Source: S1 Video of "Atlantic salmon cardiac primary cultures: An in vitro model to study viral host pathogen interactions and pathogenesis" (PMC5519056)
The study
The authors dissociate pre-hatch Atlantic salmon (Salmo salar) embryos with trypsin, plate the material, pick out pieces of cardiac tissue by eye and culture each one alone in a chambered well. They characterise these salmon cardiac primary cultures (SCPCs) and test them as a model for viral infection.

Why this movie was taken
It is part of the basic description of the living cultures. The authors sort SCPCs into two morphological types, "ex vivo" and "de novo"; this movie shows the ex vivo type. The culture is live and unstained, in a single view; the paper describes its stills from such videos as bright field with phase contrast. There is no fluorescent marker, so any colour is not a label. The overall lighting differs between the first and last frames. Wild or farmed origin, culture age, temperature, frame interval and scale are not given for this movie; the paper gives about 300 to 500 µm for the long axis of this type early on.

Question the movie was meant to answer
What does a live ex vivo type culture look like, how is it organised and attached, and what, if anything, does it do over time?

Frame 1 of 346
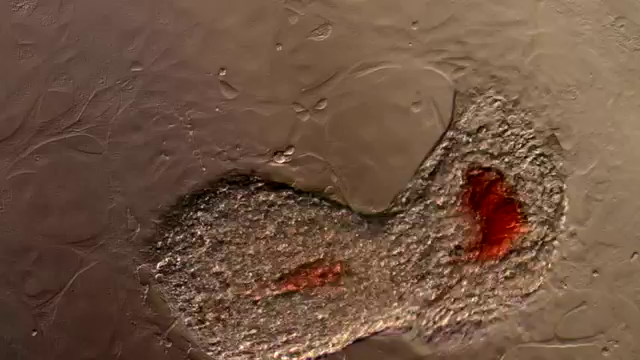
This culture is a piece of embryonic salmon heart that came through trypsin dissociation as intact tissue and now lives attached to the chamber floor. It keeps an organ-like form: two thick, densely cellular lobes join at a bend, and each holds an intensely pigmented patch. With no stain present, the pigment is probably haemoglobin in erythrocytes trapped within remnants of the heart lumen. The lobes may correspond to atrium and ventricle, but shape alone cannot identify them.

Around the explant, thin, spread and spindle-shaped cells lie flat on the substrate, probably fibroblast-like or endothelial-like cells that migrated out and help anchor it. A smooth-edged, cell-poor area lies in the notch between the lobes, bounded on its far side by a fine curved line that could be a thin sheet or the margin of the outgrowth.

Fish heart muscle is known to be myogenic: pacemaker cells depolarise spontaneously, current spreads through gap junctions, and calcium entry triggers actomyosin shortening without nerves. The movie can therefore test whether this tissue still contracts, whether the lobes act in sequence, and whether trapped blood moves with them. The compact tissue and spread neighbours suggest a healthy, well-attached culture, but one still frame cannot show whether it is beating.

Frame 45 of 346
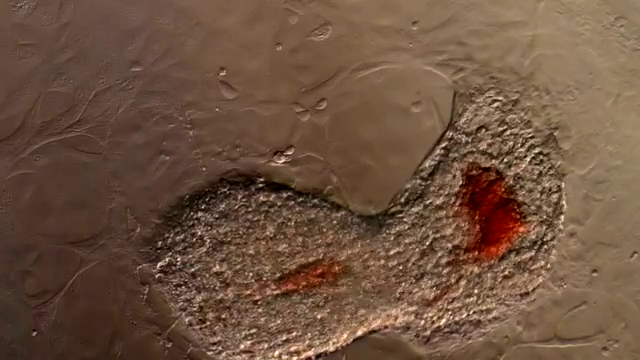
The explant is beating, with the two lobes contracting in a fixed order. The steeper lobe shortens first, its margins and blood pool drawing inward to peaks at about frames 4, 23 and 42. The other lobe follows about five frames later, at frames 9 and 28, and is shortening again at frame 45. Beats are about 19 frames apart, and the tissue is almost motionless between them. Flat cells beyond the explant stay in place, so this is no stage drift. The movements are small, at most about 1% of the explant's length, but the margins move as well as the pools.

Surviving cardiomyocytes are the likely cause. In living fish the impulse passes from atrium to ventricle and is slowed in the atrioventricular canal, so the chambers contract in turn (PMC7895799). The same order here suggests that the steeper lobe is atrium and the other ventricle, coupled across the junction, though no voltage is recorded.

The steeper pool deforms as its wall shortens, but neither pool empties. The curved margin over the notch stays still, so the beating does not visibly pull on it.

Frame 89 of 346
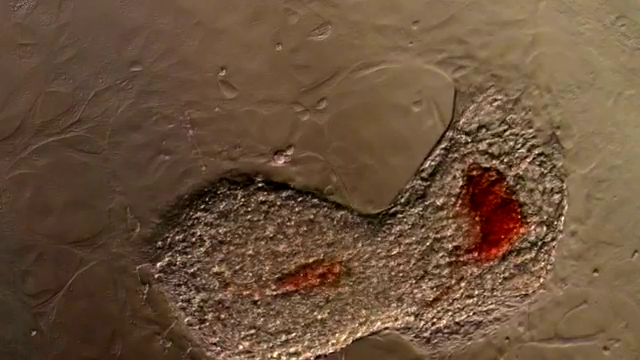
The explant keeps a regular, coordinated beat. The other lobe completes the third beat at about frame 47, then two full cycles follow: the steeper lobe peaks at about frames 61 and 81, and the other at 66 and 86. The interval stays at 19–20 frames and every contraction of the steeper lobe is followed by one of the other, so no beat is dropped at the junction. The tissue then springs back to nearly the same form, with no net migration or change of shape.

The other lobe is not merely being tugged. It gathers inward when the steeper lobe has almost returned to rest, as expected if its own cardiomyocytes are excited after a delay of about a quarter of a cycle. Its pool shifts and narrows slightly with each contraction.

The streak toward the junction fades while the tissue is moving and returns at rest. Motion softens fine detail, so this need not mean that blood is flowing, and neither pool visibly empties into the other. The image also softens around frames 60–75, so the first of the two full beats may look weaker than it was. The surrounding flat cells hold their positions.

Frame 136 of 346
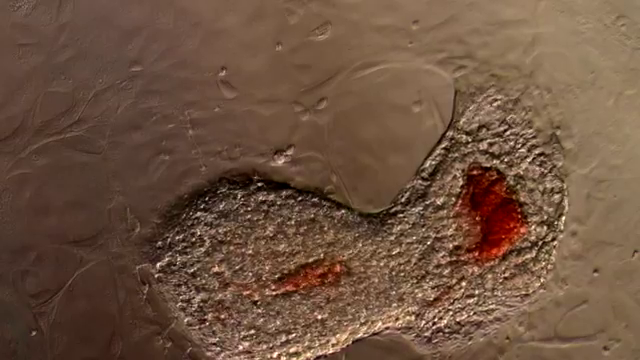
The explant goes through two more complete beats and, at frame 136, is just beginning another. The steeper lobe peaks at about frames 100 and 120, and the other lobe 4–5 frames later, at 105 and 124. Each cycle is about 13–14 frames of movement followed by 5–6 frames of near-complete stillness. The constant interval, order and delay point to one pacemaking site driving both lobes, probably in or near the steeper lobe, rather than two lobes beating independently. In zebrafish embryos contraction likewise begins at the inflow end, continues through the atrium and then reaches the ventricle (PMC3473062).

Between beats the lobes return to the same form, and the flat cells keep their places. The hollow on the inner side of the steeper lobe's pool, with its pale tint, is present at rest as well as during contraction. It is therefore mainly a fixed feature of the wall or clot, which each contraction deforms only a little.

The streak toward the junction stays in place, and no blood visibly passes between lobes: this heart tissue beats in sequence without visible pumping.

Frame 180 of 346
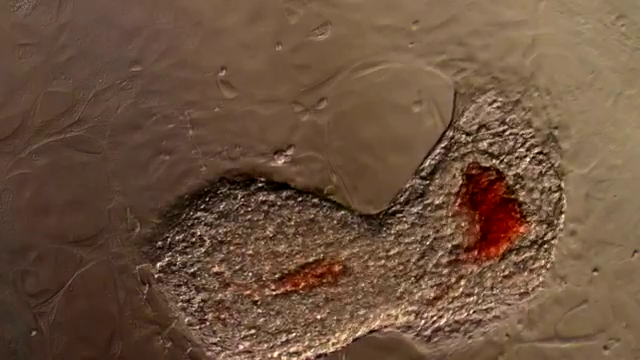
The explant beats on at the same rate: the steeper lobe contracts at about frames 139, 159 and 178, and the other lobe follows at 144 and 163. Frame 180 falls just after a peak in the steeper lobe, which explains why that lobe's outer margin lies slightly inward and its pool is a little displaced. These are phases of a beat, not lasting changes.

The lobes shorten in different patterns. The steeper lobe's tip and margins draw in toward its interior, whereas the other lobe gathers most strongly in the part nearer the junction and only weakly at its far end. Each lobe's interior shrinks by roughly 3% in area at its own peak. Since the other lobe shrinks as the steeper one recovers, its movement is active contraction and not just passive pulling.

The flat cells beyond the explant barely move, while those touching the steeper lobe are tugged slightly with each beat and return, as expected of elastic attachments. The corner of the pool moves with its wall, probably because packed or clotted erythrocytes are deformed in place. No blood passes between the lobes.

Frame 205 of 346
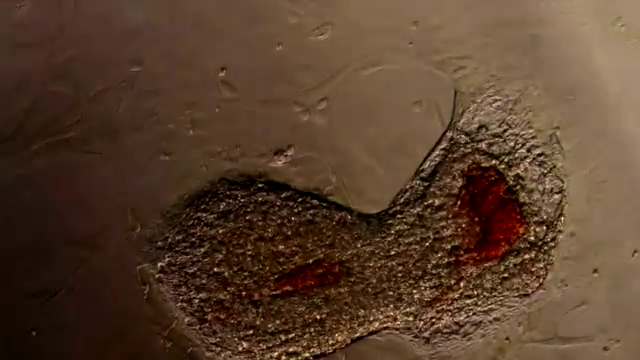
The explant completes one beat and performs another. The other lobe peaks at about frame 183 and relaxes, both lobes rest, and then the steeper lobe contracts at about frame 197, followed by the other at 202. By frame 205 the other lobe is relaxing. The interval remains about 19 frames and the delay about five, so the pacemaker and the conduction between lobes are still steady. Neither blood pool fills, empties or passes blood to the other; both only deform with the muscle around them.

From about frame 198 the illumination drops unevenly, so the darker pools should not be read as added or deoxygenated blood, nor the fading flat cells beside the other lobe as detachment. Those still visible keep their places, and the beat goes on as the light falls. The other lobe's tapered pool largely keeps its outline although the surrounding muscle contracts, which suggests that its erythrocytes are packed or clotted in a narrow cleft.

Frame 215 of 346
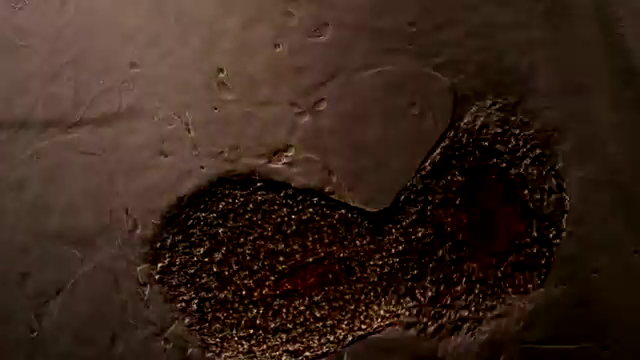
The explant passes from relaxation into rest and then probably starts its next beat. The other lobe finishes relaxing by about frame 207, both lobes lie still for several frames, and at frames 214–215 the steeper lobe's margins begin to draw inward, just when the established interval predicts. The light changes sharply at that moment, so this onset is less certain than earlier ones. As the illumination shifts, the long, thin cells beside the other lobe become readable again in their former places, confirming that their earlier fading was not detachment. Fine processes also stand out close to that lobe's edge, probably from outgrowing stromal cells that help hold the tissue to the substrate.

Both lobes now look darker and more coarsely speckled, most likely because many cell layers scatter and block the altered light, whereas the surrounding outgrowth is thin enough to transmit it. The steeper lobe's blood pool nearly disappears into this darkness, but that is no evidence of emptying, since no blood appears in the junction or the other lobe.

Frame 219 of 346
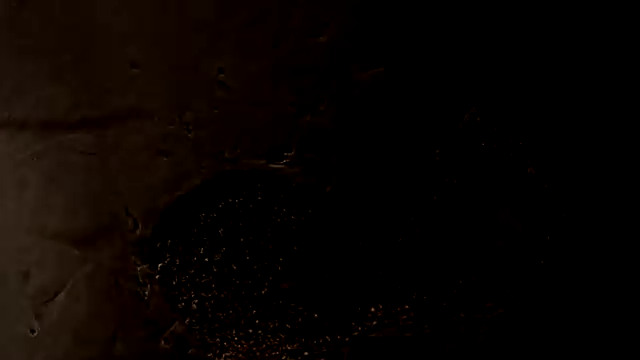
The heart culture shows no biological change that can be followed here, because the light fails across it within a few frames, first over the steeper lobe and last over the flat cells beyond the other lobe. The outgrowing cells that remain visible, including the long, thin ones and those touching the other lobe's edge, keep their shapes and places as they dim, so the culture has neither detached nor shifted.

Both blood pools and the curved margin over the notch are lost in the darkness, which says nothing about emptying, clotting or loss of tension. The other lobe still shows scattered bright points, probably where rounded cells or cell borders near its surface bend the remaining light, while its thick interior blocks the rest. These points thin out as the light falls, so their loss cannot be read as cell death or movement. Whether the cardiomyocytes are contracting cannot be judged.

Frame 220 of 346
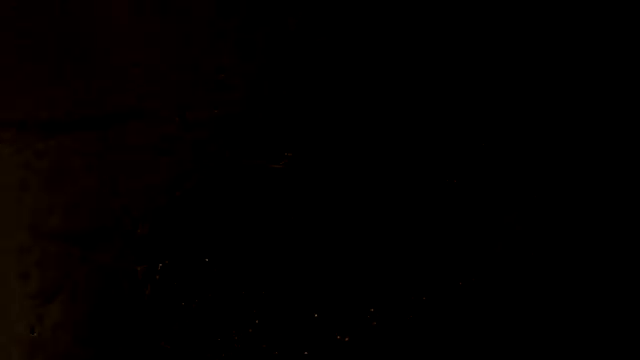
The explant and its outgrowth show no biological change between these adjacent frames; the light simply falls almost to nothing. The cells touching the other lobe's edge, and a few of the brightest points in and along that lobe, remain where they were. The tissue is therefore still attached and has not shifted as far as can be seen, although one frame step is too short to test slow migration or remodelling.

The surviving points are probably the most strongly refracting rounded cells or cell borders at the tissue surface, and the loss of the fainter ones follows the failing light rather than cell death. The steeper lobe and both blood pools cannot be read, so this moment adds nothing about contraction, coupling between lobes or movement of the trapped blood.

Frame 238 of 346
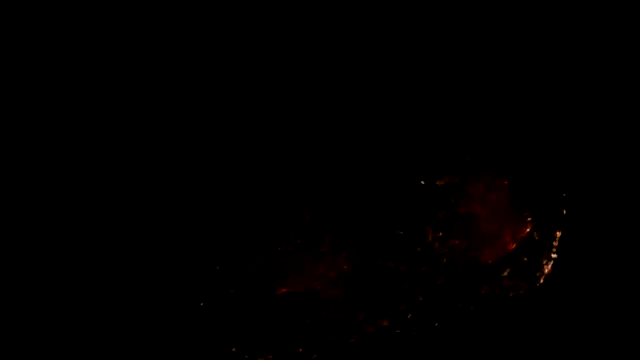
The explant still holds its two blood pools in separate lobes. As faint light returns, now mostly scattered by the tissue itself against a dark surround, each pool reappears as a dim, pigmented glow in about its former place, the other lobe's still tapering at one end. The steeper lobe's pool therefore did not empty when it was lost from view. The pools look strongly tinted while the points on the tissue edge look nearly white, which fits haemoglobin filtering the scattered light and supports trapped erythrocytes, though it does not prove it.

A beaded line follows the steeper lobe's outer margin, probably rounded surface cells or cell borders that scatter strongly. The flat outgrowing cells are unseen, most likely because they are too thin to scatter enough light, so this is no sign of detachment. With the lighting so altered, outlines cannot be compared closely enough to judge contraction or coupling between lobes.

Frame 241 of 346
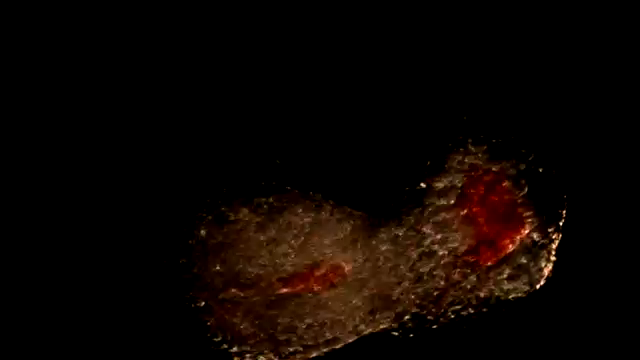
The explant proves to be one continuous, solid piece of heart tissue, with its two blood pools embedded apart within it. As scattered light strengthens over a few frames, pale tissue fills in across the junction, and each pool sharpens in its former place: a broad patch in the steeper lobe and a narrow, tapered one in the other. No pigmented channel joins them across the junction, which favours blood trapped in separate pockets of old lumen, though a collapsed or deeper passage could be hidden.

The steeper lobe's surface is coarsely clumped and the other's finer and more even, perhaps reflecting different wall architecture or surface cells. A dark crescent lies between the steeper lobe's pool and its beaded outer margin, possibly a fluid space, a thin wall or only shadow.

The other lobe is probably contracting: its interior and the junction draw inward over frames 239–241, in the directions seen in earlier beats and close to the time that the rhythm before the darkness predicts. The rapidly changing light makes this tentative, and most of the apparent growth of lobes and pools follows the light.

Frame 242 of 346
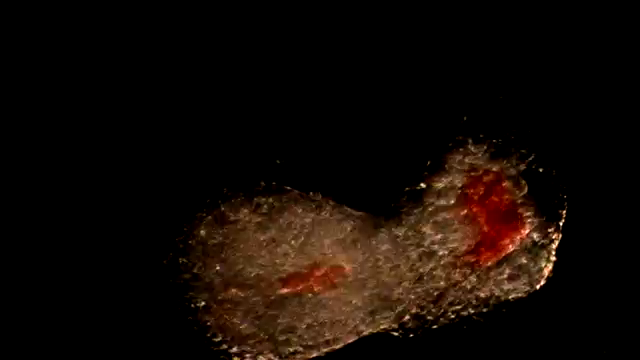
The explant shows no resolvable movement across this single frame step. Its bright edge points and both blood pools keep their places, and the apparent filling-out of the other lobe's rounded margin and of the junction follows the strengthening light, not growth or relaxation.

The steeper lobe's anatomy is now clearer. Pale tissue occupies a hollow in the inner side of its blood pool, and the pool's lower inner corner tapers toward the junction, much as in the earlier transmitted light. Because the hollow appears under both kinds of lighting, it is probably a real feature, perhaps wall muscle bulging into or overlying the old lumen, so its presence alone need not mean contraction. The pool is also unevenly tinted, suggesting that erythrocytes are packed to different depths or partly covered by tissue. No pigmented channel crosses the junction, so the pools still look separate, and beating remains unreadable here.

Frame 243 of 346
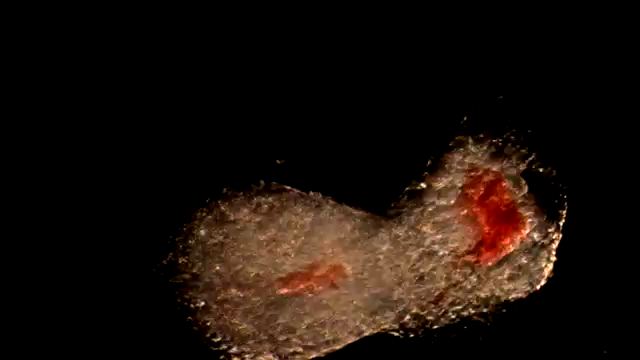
The explant shows no resolvable contraction over this single frame step: its edge points, the notch and both blood pools stay in place, while stronger scattered light brings out more of the tissue between them.

A short, dark, pigmented streak now stands out more clearly in the steeper lobe, between its pool and the tissue's lower margin on the side toward the junction. It is probably the faint streak seen in transmitted light, so it is likely a real structure, perhaps a few erythrocytes caught in a cleft or small vessel-like remnant. Speckled, pale tissue separates it from the pool, with no visible connection.

The other lobe's pool looks paler as the tissue around it brightens, which suggests that it lies deeper, under cells that scatter light above the blood, rather than that it lost erythrocytes. The steeper lobe's pool stays strongly tinted, so its blood is probably thicker or nearer the surface.

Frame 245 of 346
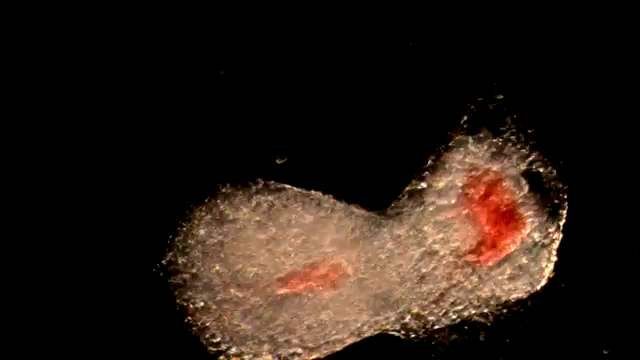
The other lobe relaxes over these two frame steps: its interior and the tissue at the junction move back outward in the directions seen at the end of earlier beats, although strengthening light adds to the apparent filling-out of the margins. Both blood pools keep their separate places apart from this small recoil.

The extra light helps with the dark crescent between the steeper lobe's pool and its beaded outer margin. It stays dark while the tissue on both sides brightens, which favours a space poor in scattering material, such as fluid or a very thin wall, over simple underexposure, though shadow is still possible. The beaded margin can now be followed further round toward the lobe's tip, where scattered points lie beyond the dense tissue with dark gaps between. These may be surface cells on a thin covering layer, perhaps epicardium-like, partly lifted from the muscle, or loosely attached outgrowing cells.

The pigmented streak fades against its brightening surroundings but stays put and unconnected to the pool, consistent with a few erythrocytes lying beneath scattering cells.

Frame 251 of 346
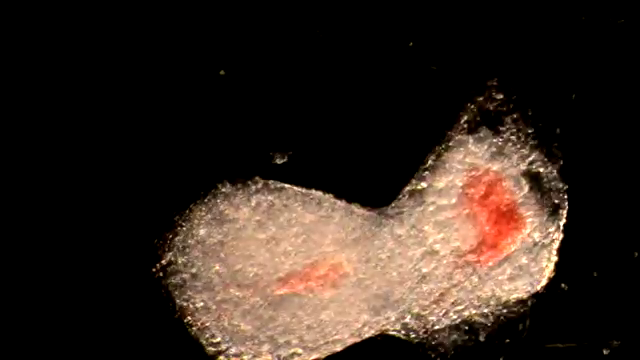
The explant finishes relaxing within the first one or two frames and then rests: the notch, margins and both blood pools keep their places, as in the still phase between earlier beats, while the strengthening scattered light reveals more of the thin edges. At the steeper lobe's tip, the isolated points fill in to a tapering cap of sparse, grainy tissue around a dark gap. This favours a thin covering layer or outgrowth still joined to the lobe over loose cells lying nearby. A similar faint fringe appears beneath that lobe's lower margin, probably cells spreading from the explant onto the substrate.

Faint grainy material now shows within the dark crescent beside the steeper lobe's pool, so my earlier preference for a scatter-poor space should be weakened: a thin, cellular wall is at least as likely, perhaps over fluid. The pool's lower inner corner pales with little change in its reach, which fits brighter tissue overlying a thin layer of erythrocytes better than blood moving away.

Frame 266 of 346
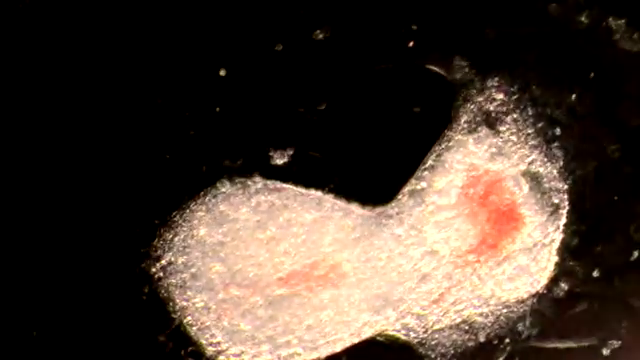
The explant completes a clear beat under the scattered light. From about frame 253 the steeper lobe draws inward to a peak near frame 256, the other lobe follows near frame 261, and both are at rest again by frame 266. The order, the delay of about five frames and the amplitude match those before the darkness, and the beat falls within about a frame of the time the earlier rhythm predicts. The pacemaker therefore probably kept running unseen, and the lobes are still coupled.

The other lobe's tapered pool is now almost veiled by brightening tissue, supporting the idea that its erythrocytes lie deeper. The steeper lobe's pool pales too, mainly at its thin edges, so its slight apparent shrinkage is no evidence of emptying.

Most of the dark crescent fills with grainy material, leaving darkness mainly at its upper end; this strengthens the case for a thin cellular wall. The tip's cap also becomes nearly continuous, and scattered cells and a short, curved strand appear just beyond it. The strand may be part of the fine margin seen earlier over the notch. Beside the steeper lobe, elongated and clumped outgrowth is visible again, so at least some of it remained attached through the darkness.

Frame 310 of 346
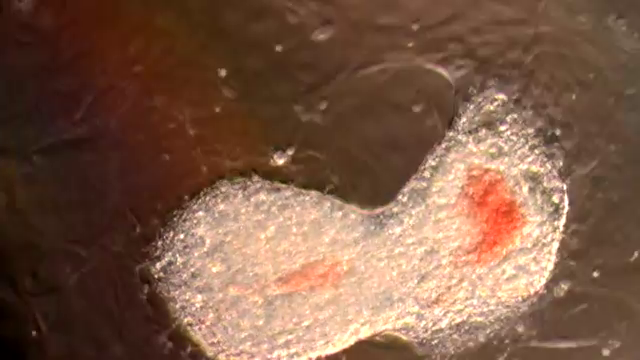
The explant beats twice more, in the same order, as transmitted light returns to the scattered light. The steeper lobe peaks at about frames 275 and 295, the other lobe at about 280 and 300, with rest between the beats and at frame 310. The interval is still 19–20 frames, so the changing light has no measurable effect on the rhythm. The flat, elongated outgrowing cells reappear around both lobes, including beside the other lobe, so the outgrowth persisted through the darkness.

The short strand near the steeper lobe's tip proves to be the brightest part of the fine margin over the notch, which now forms a continuous arc joining that lobe's inner side. The arc bows away from the notch around a smooth, cell-poor area, as would the rim of a gap in a cell sheet, though a thin membrane is also possible.

The other lobe's pool sharpens and deepens in tint without spreading, and a faint pigmented tail continues from its tapered end, probably erythrocytes in a narrow cleft. Its earlier veiling was therefore partly glare, which weakens my argument that its blood lies deeper. No pigmented channel crosses the junction.

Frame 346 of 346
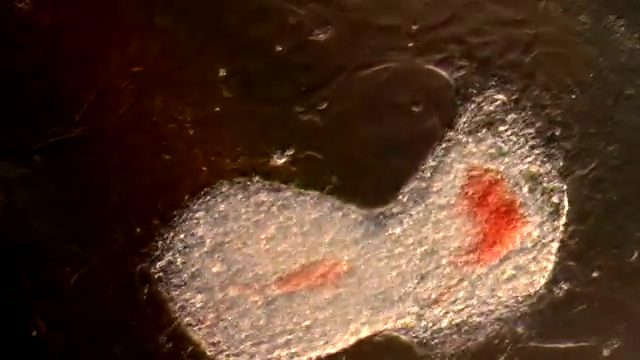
The explant is still beating as the movie ends. The steeper lobe contracts at about frames 314 and 334, the other lobe follows at about 319 and 339, and both have settled to rest by frame 346. The interval and the five-frame delay are unchanged from the start, so pacemaking and conduction between the lobes have held steady throughout the visible parts of the movie, and every visible contraction of the steeper lobe was followed by one of the other wherever the light allowed a check. It remains an anchored, two-lobed piece of heart with separate blood pockets.

The steeper lobe's pool shifts with its wall at each beat and returns, and the hollow on its inner side persists at rest. Its outer point looks sharper as the glare eases, so that need not be a new displacement of blood. The short pigmented streak near the junction and the tail of the other lobe's pool stay in place, supporting fixed clefts of trapped blood over flow. A narrow crease beside the steeper pool's lower outer edge is present both in contraction and at rest, suggesting a folded wall. The arc over the notch and the visible outgrowth hold position, so no detachment or migration is resolved.

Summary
This explant is a compact, two-lobed piece of embryonic salmon heart that beats regularly, anchored among flat, spindle-shaped cells that probably migrated out of it. Each lobe holds a pigmented pocket, probably erythrocytes trapped in old lumen, and no pigmented channel joins the pockets.

In frames 1–205 the steeper lobe contracts eleven times, at intervals of 19–20 frames, and the other lobe follows every time, 4–5 frames later, about a quarter of a cycle. Each lobe's interior shrinks by roughly 3% in area at its own peak, margins move by at most about 1% of the explant's length, and the tissue lies almost still for 5–6 frames between beats. Flat cells beyond the explant stay put; those touching the steeper lobe are tugged slightly and return.

From about frame 198 the light fails, and around frames 221–235 nothing can be seen. As scattered light returns, the other lobe is probably contracting near frame 241. Five more clear beats follow in the same order, with the steeper lobe peaking near frames 256, 275, 295, 314 and 334. They fall within about a frame of the rhythm projected from before the darkness, so beating probably continued unseen. The outgrowth reappears where it was, and at frame 346 the explant keeps its form and anchorage. The frame interval is unknown, so no rate per minute can be given.

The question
The movie answers this well. An ex vivo culture is a thick, organ-like, two-lobed explant with separate blood pockets, surrounded by flat outgrowth. Attachment is inferred from the fixed positions, the adjoining cells and their elastic return after each tug; the adhesive contacts themselves are not seen.

Over time it contracts spontaneously, rhythmically and in sequence, steeper lobe first. The other lobe shrinks as the steeper one recovers, so it contracts actively and is not simply pulled. No net migration, detachment or transfer of blood between lobes is seen: the tissue beats without visible pumping.

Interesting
First, the fixed order and delay resemble an atrium driving a ventricle. In fish the impulse slows in the atrioventricular canal (PMC7895799), so the steeper lobe may be atrium, the other ventricle, and the junction a surviving canal. Confidence is high for the sequence and moderate for the chamber names. Chick atrial and ventricular fragments placed in contact can also synchronise, with the atrial piece leading (PMC7552607), so order alone does not prove an original connection. Voltage or calcium imaging with chamber-specific myosin staining, then a cut across the junction, would test it.

Second, both pools persist as separate pockets although the muscle around them contracts. The lumen may have collapsed or sealed, or the blood may have clotted. Confidence is high that no large transfer occurs, but low about the cause. Optical sectioning with endothelial and erythrocyte markers, or dye injected into one pocket, would show any connection.

Third, a smooth arc spans the notch beside a cell-poor area and joins the steeper lobe, yet barely moves when that lobe contracts. It could be the rim of a cell sheet or a thin membrane held mainly by the substrate. Confidence is high that it is a real, stable structure, but low about its identity. Actin, nuclear and matrix staining, then laser cutting to look for recoil, would distinguish these.

